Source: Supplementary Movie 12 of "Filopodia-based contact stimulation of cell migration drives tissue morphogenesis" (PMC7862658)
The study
The authors remove developing testes from Drosophila pupae, keep them alive in organ culture, and film the nascent muscle cells (myotubes) that move over the testis surface. They use genetic knockdown, drugs and laser ablation to test what controls this movement.

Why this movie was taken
It tests the role of the cell-cell adhesion molecule N-cadherin. Two testes are shown side by side: wild type (left, "WT") and N-cadherin knockdown by RNAi in myotubes using mef2-Gal4 (right, "ncad RNAi"). Two RNAi lines were used in the study; which one is shown is not stated. The greyscale signal is most likely LifeAct-EGFP, which labels filamentous actin in the myotubes; the text does not state this for this movie. Testes were taken at 33 h after puparium formation. Spinning disc z-stacks were taken every 5 min; the printed clock runs from 0 to 420 min. The scale bars carry no number; the matching figure overview uses 50 µm.

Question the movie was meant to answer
Does lowering N-cadherin change how myotubes move and how they are arranged relative to one another, compared with wild type, and if so how?

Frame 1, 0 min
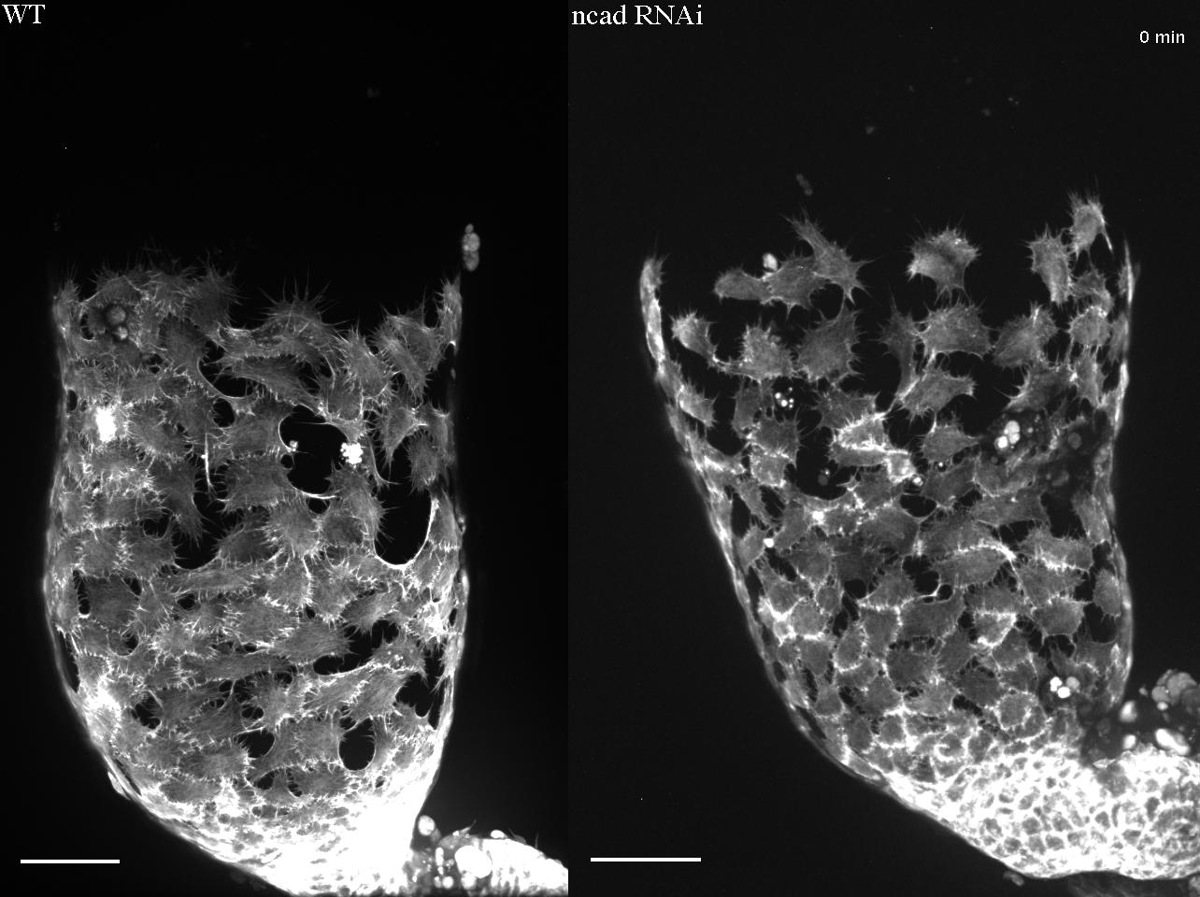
Nascent myotubes are spreading as a loosely connected sheet over the pupal testis, on their way to forming its muscle coat. From other work, these multinucleated cells arise from myoblasts on the genital disc, enter at the testis base (the densely packed, bright end here) and migrate toward the free tip, crawling on filopodia between the germline-containing core and an outer pigment cell layer. N-cadherin joins neighbours across their contacts, so the knockdown asks whether adhesion holds the sheet together, and whether advance depends on it.

Both sheets have already covered much of the visible surface. Wild-type myotubes form a nearly continuous, interlocking layer, with filopodia crossing between neighbours and projecting from the front into cell-free space. Its few large gaps have smooth, concave, actin-rich edges, suggesting contractile cables under tension.

In the knockdown, myotubes toward the front are more separated and compact; one leading cell looks detached, and short spikes surround much of each cell's perimeter. Nearer the base, cells still touch along actin-rich borders, perhaps through residual N-cadherin, other adhesion molecules or simple crowding. The loosened front fits weaker adhesion arising before filming, but one testis per genotype and slightly different stages or mounting leave this open. Movement cannot yet be judged.

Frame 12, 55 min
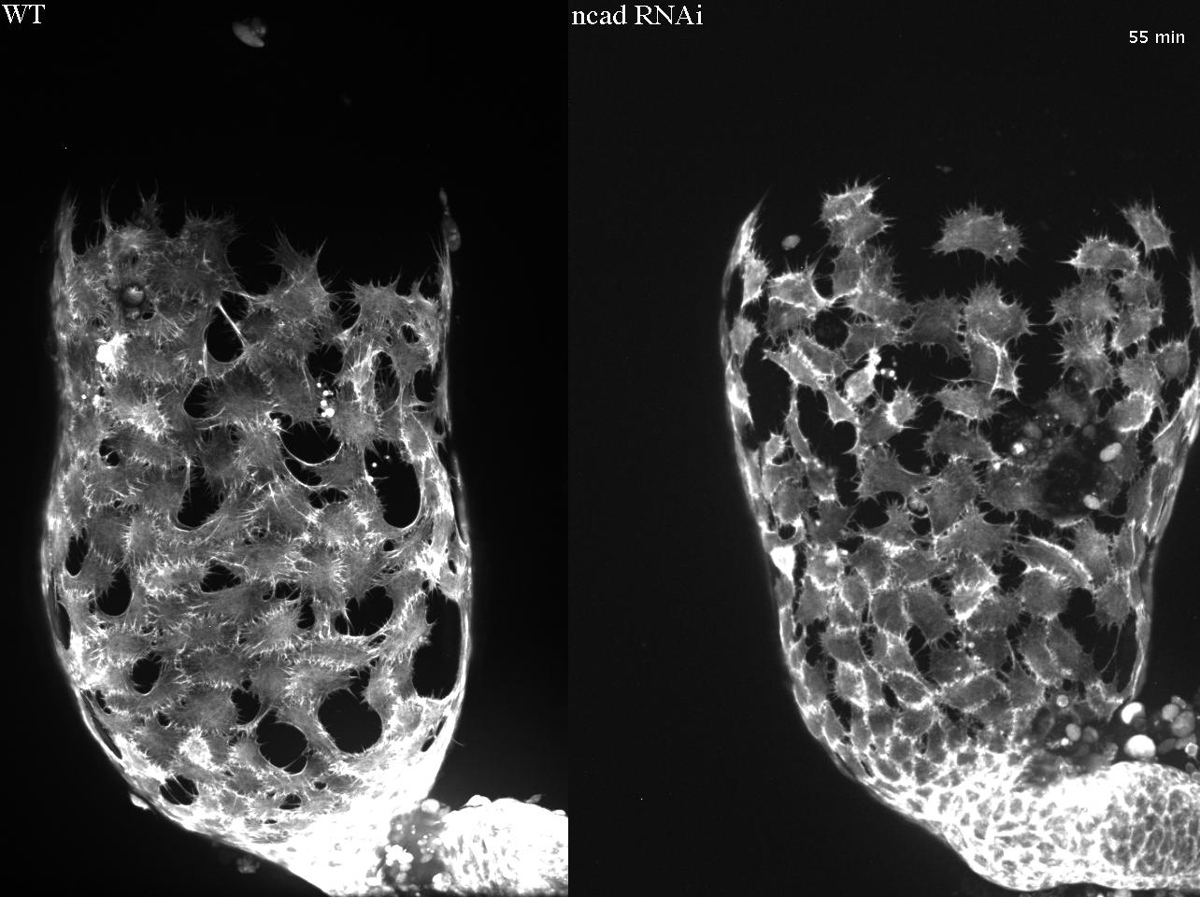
Both myotube populations advance toward the tip, but the wild type moves as a connected sheet while the knockdown moves more like loosely associated individuals. The wild-type front gains roughly 10–25 µm (taking the bar as 50 µm), most along one flank, and stays joined to cells behind. More rounded gaps open within the sheet, especially near the base, while stretched cells and thin actin-rich strands bridge between neighbours. Probably forward crawling strains a layer whose adhesions hold, so tension goes into enlarging holes with contractile rims rather than into releasing cells.

In the knockdown, the central leader is not isolated throughout. It stretches its rear until it grips the cell behind at about 5–15 min, then lets go, trails a thin thread for a few minutes, and by 35 min has rounded up and broadened alone, still extending spikes around its perimeter. Its contact therefore forms but gives way as the leader pulls, which fits weak adhesion. Cells behind it change shape and shift contacts, leaving irregular spaces; some concave edges and actin-rich borders persist, so cohesion is reduced, not abolished. Reduced N-cadherin therefore does not prevent protrusion or movement. The organ itself shifts and tilts, so the two speeds cannot yet be compared.

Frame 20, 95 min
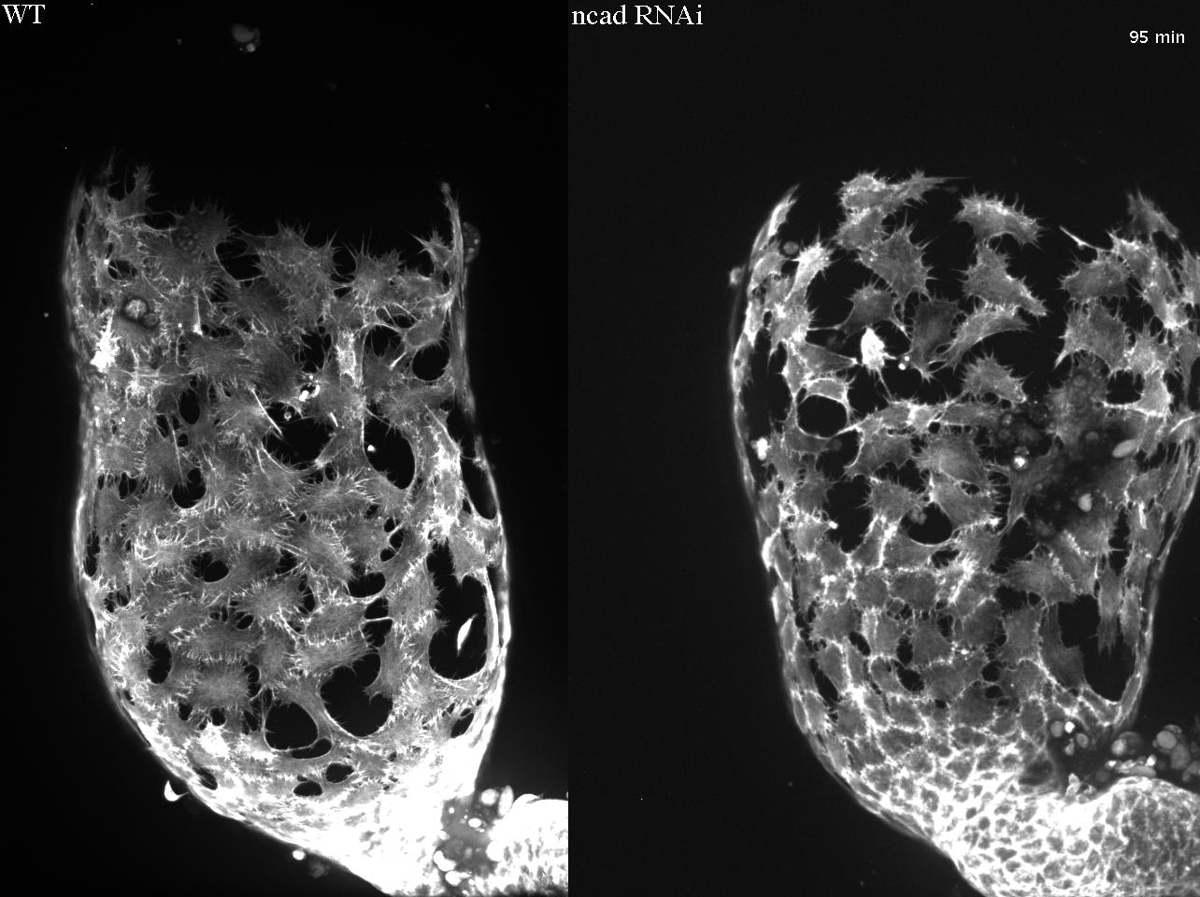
Wild-type myotubes are remodelling a connected sheet, while knockdown myotubes continue to exchange loose contacts. In the wild type, cells along the leading flank crawl on by about 15 µm while the centre of the front hardly moves. The lagging side appears to catch up, but much of that comes from the organ tilting by about 4°. Some upper gaps shrink as cells spread into them, while others near the base and margin enlarge. Dense filopodia still interlock neighbours, so the sheet probably keeps its continuity by trading edges between holes as well as by stretching.

In the knockdown, followers close in behind the formerly isolated leader and form a loose file, while a neighbouring front cell elongates sideways. One cell behind the front becomes compact and very actin-rich, perhaps contracting or dying. Separated cells can therefore re-approach one another. Smooth-rimmed gaps also appear or widen, so rounded, apparently tensed edges do not require full N-cadherin levels. Organ shift and the curving tip still prevent a fair speed comparison.

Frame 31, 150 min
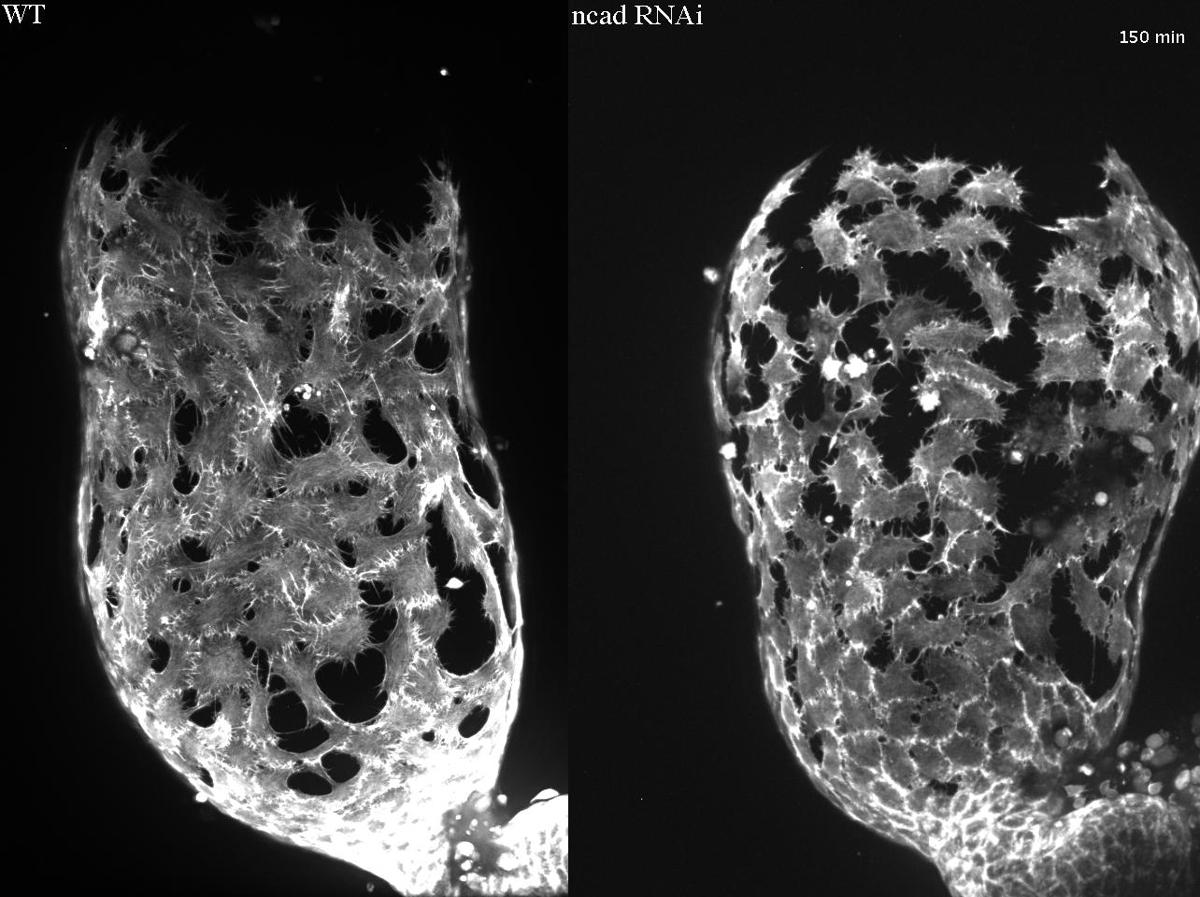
Knockdown myotubes keep crawling and swapping contacts, but some cells are also lost from the loosened layer. The compact, actin-rich cell behind the front rounds up and breaks into clumps, favouring death over simple contraction. A second cell, part of a sideways chain at first, pulls in its extensions and rounds up too, and another beside the first follows. Their collapse removes bridges and probably helps open the space behind the leaders. The wild type also holds debris in one gap, and a very bright cell on its flank is condensing into beads, so death cannot be pinned on N-cadherin loss.

The knockdown leaders briefly link into an arc along the front, then shorten into distinct, spiky cells, while flank cells stack along actin-rich borders beside a lengthening cleft. Contacts therefore form but seem easily remodelled.

The wild-type front is still moving at much its earlier pace, gaining about 10–25 µm, fastest along one flank, and its leaders stay tied to followers. Large basal gaps persist, crossed by thin cell bridges, so cohesion does not mean gap-free coverage. The knockdown testis also shifts, so speed remains unresolved.

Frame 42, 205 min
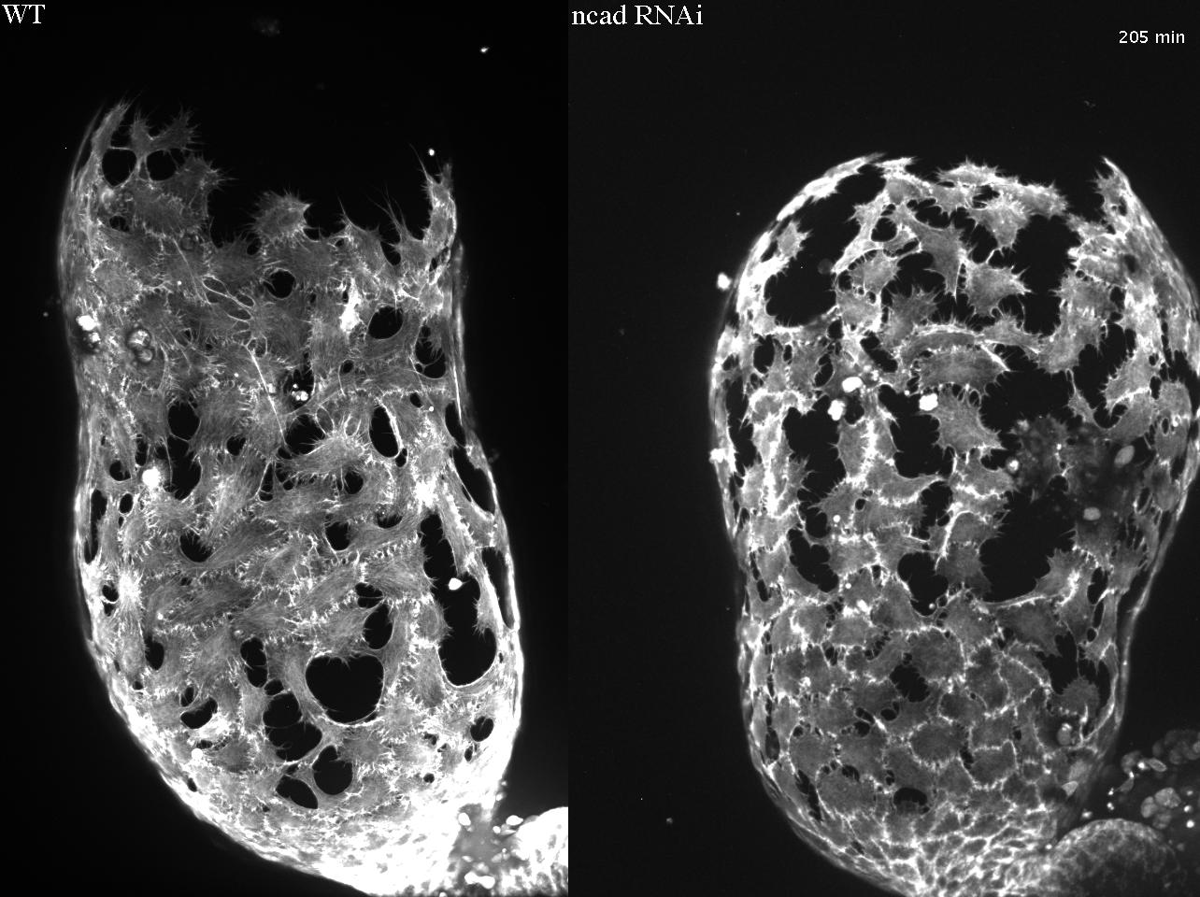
Knockdown myotubes redistribute into a more open network, and separated groups reconnect across the cleft along one flank. Two stacked cells behind the leaders elongate sideways into an arc, and late in the interval the upper one meets flank cells through thin extensions. Leaders also spread along the curving tip, so contact-making survives N-cadherin reduction. Behind them, cells line up in files joined by actin-rich borders, with long spaces between. The basal flank gap largely fills as neighbours move in, while a smooth-edged gap widens near the opposite shoulder. The knockdown's dead clumps persist without clear new death there, so cell loss alone cannot explain the changing holes; crawling and uneven tension probably contribute.

Wild-type cells are now the ones visibly collapsing. The beading flank cell breaks into clumps, a well-spread mid-sheet cell shrinks within about 15–20 min into a dense, rounded body, and an actin-rich cell behind the front begins to condense. Probable death therefore occurs with normal N-cadherin too, perhaps from culture or imaging stress, and neighbours keep most of the sheet joined around it. Wild-type leaders barely advance except along one flank, where small gaps open among connected cells. Mid-sheet gaps narrow or shift, yet the large basal holes remain. Several cells there show parallel actin fibres, suggesting tension. Coverage therefore changes mainly by local rearrangement, and cohesion, not motility, remains the clearer difference.

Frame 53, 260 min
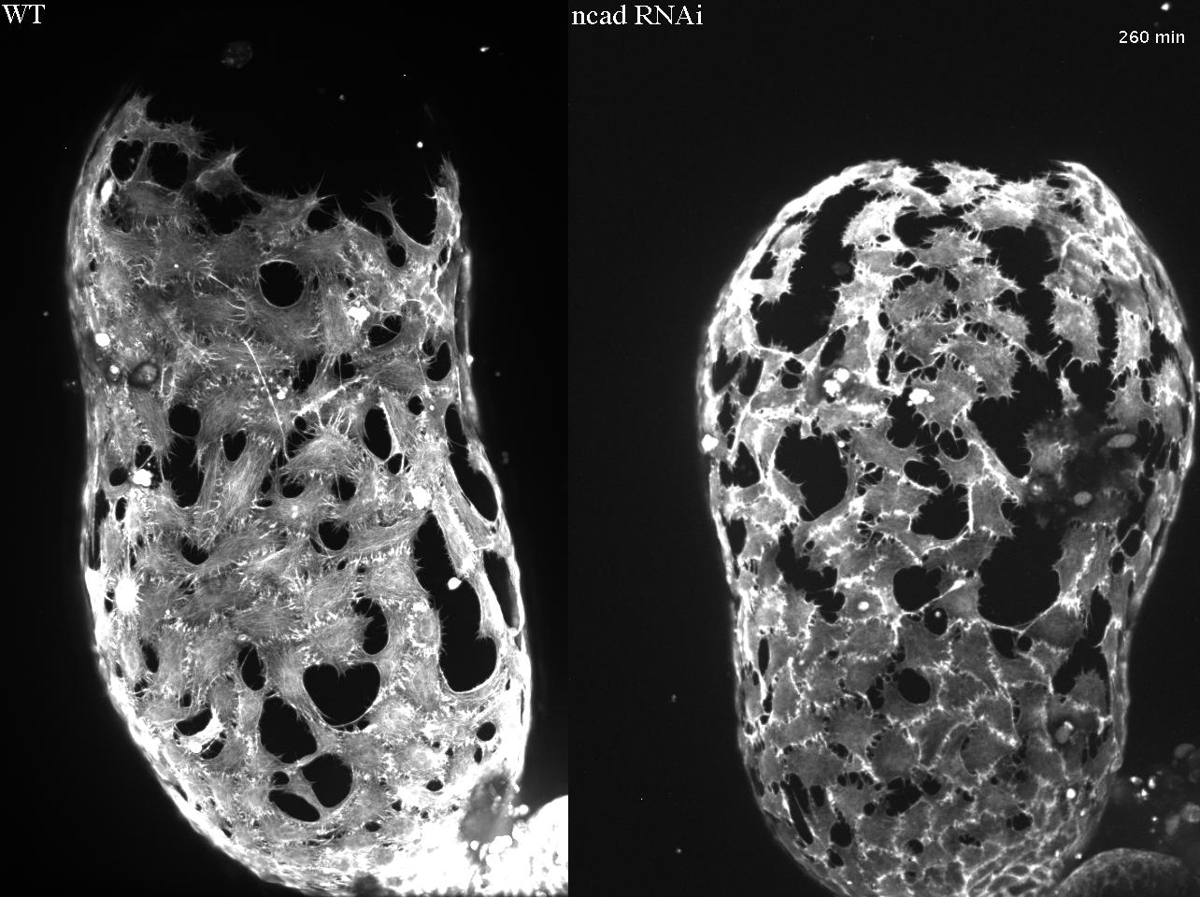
Knockdown myotubes regroup into separate streams instead of closing the sheet. The two arched cells behind the leaders shorten and broaden, and their link to the flank cells thins to a fine tether that still just holds. A long cleft now lies between a central cluster and a flank stack, so the reconnection survives only as a thread. Within each group, short actin-rich spikes still join neighbours, probably through contacts too weak to hold broad cell bodies together across a wide space. Farther back, one cell stretches along the bare area while an irregular gap rounds up, again showing tension despite reduced N-cadherin. Small gaps multiply among the basal cells, so loosening now reaches that once-crowded region, perhaps as cells spread or move forward.

The wild-type sheet remains connected with little net advance. The two cells that condensed earlier, one mid-sheet and one behind the front, now break into bright blebs, which favours death. A hole behind its front enlarges into a smooth circle, while leading cells bridge across a new gap at the edge. Some basal strands disappear and holes merge, suggesting that cohesive tension can enlarge gaps as well as preserve continuity.

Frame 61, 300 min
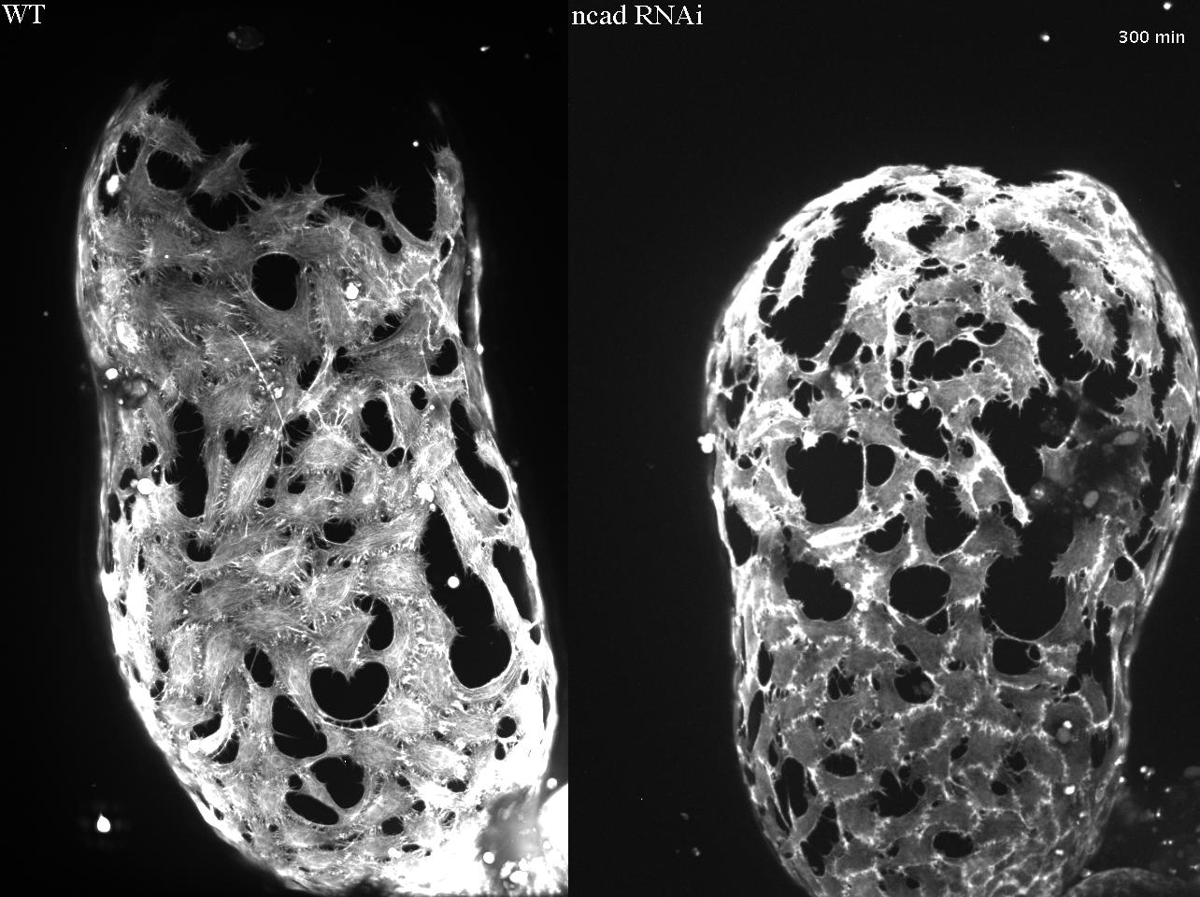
Knockdown myotubes shift from loose groups toward a perforated net, as cells pull in or stretch between their remaining contacts. The last tether between the central cluster and the flank stack stays taut for about half an hour, then snaps at about 295 min, so even a single fine contact can bear load before it fails. Around the mid-organ, gaps widen and become rounder, with thin cell arms between them. One cell beside the largest of these gaps narrows into a dense actin bar, and the cell along the bare flank draws into a thin, actin-rich strip with a blunt end. Both fit contraction with weak anchorage. Early death is possible, but neither has fragmented. A flank cell spreads into the bare area while the cleft nearer the tip stays open, so protrusion continues without closing it. Gaps also keep multiplying among the basal cells, whose spiky, actin-rich borders still connect them.

The wild-type sheet changes little: its front barely advances and its large basal holes persist. The round hole behind the front enlarges slightly and loses its circularity, while one basal hole narrows. Broad, interlocked cells with aligned actin fibres probably spread tension across many contacts, whereas the knockdown concentrates it in fewer bridges.

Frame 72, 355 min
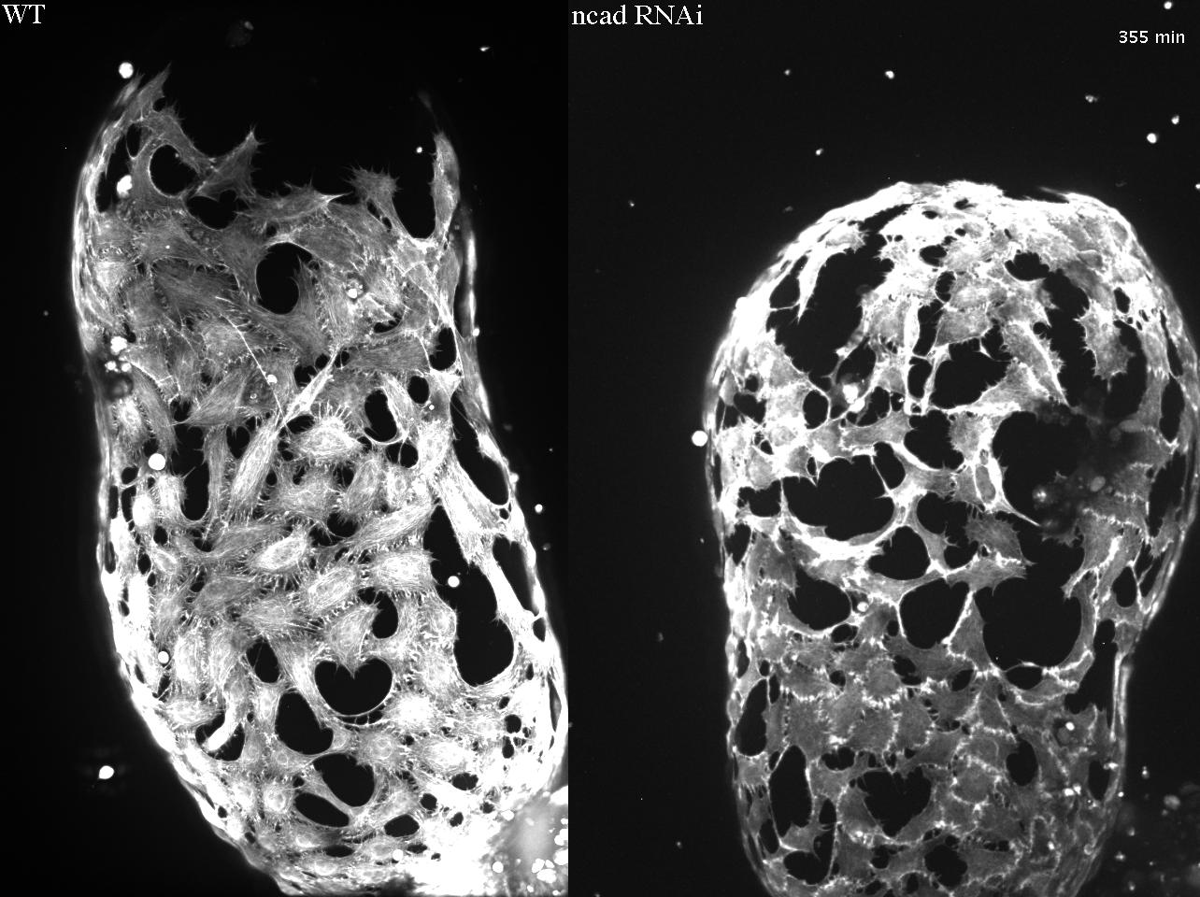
Knockdown myotubes are pulling farther into a network of narrow cell arms around open spaces, yet the two strained cells flagged earlier survive. The dense actin bar lengthens into a curved band along the lower rim of the large mid-organ gap, and the strip beside the bare flank broadens, opens a slit and draws its blunt end into a fine tail. Tension and stretching now explain both better than early death. The thin bridge beside that gap shifts and thins as the space widens. Nearer the tip, a once-broad cell narrows along the cleft, which stays open. Toward the base, some gaps close into a compact patch while others enlarge and lose their ragged edges, so cells probably cluster locally at the expense of even coverage.

The wild-type front barely advances, but its mid-sheet also changes: cells look more compact, with small gaps between them crossed by many filopodia. Wild-type cells can therefore loosen locally without the sheet splitting into strands. Contact density, rather than absence of gaps, separates the genotypes.

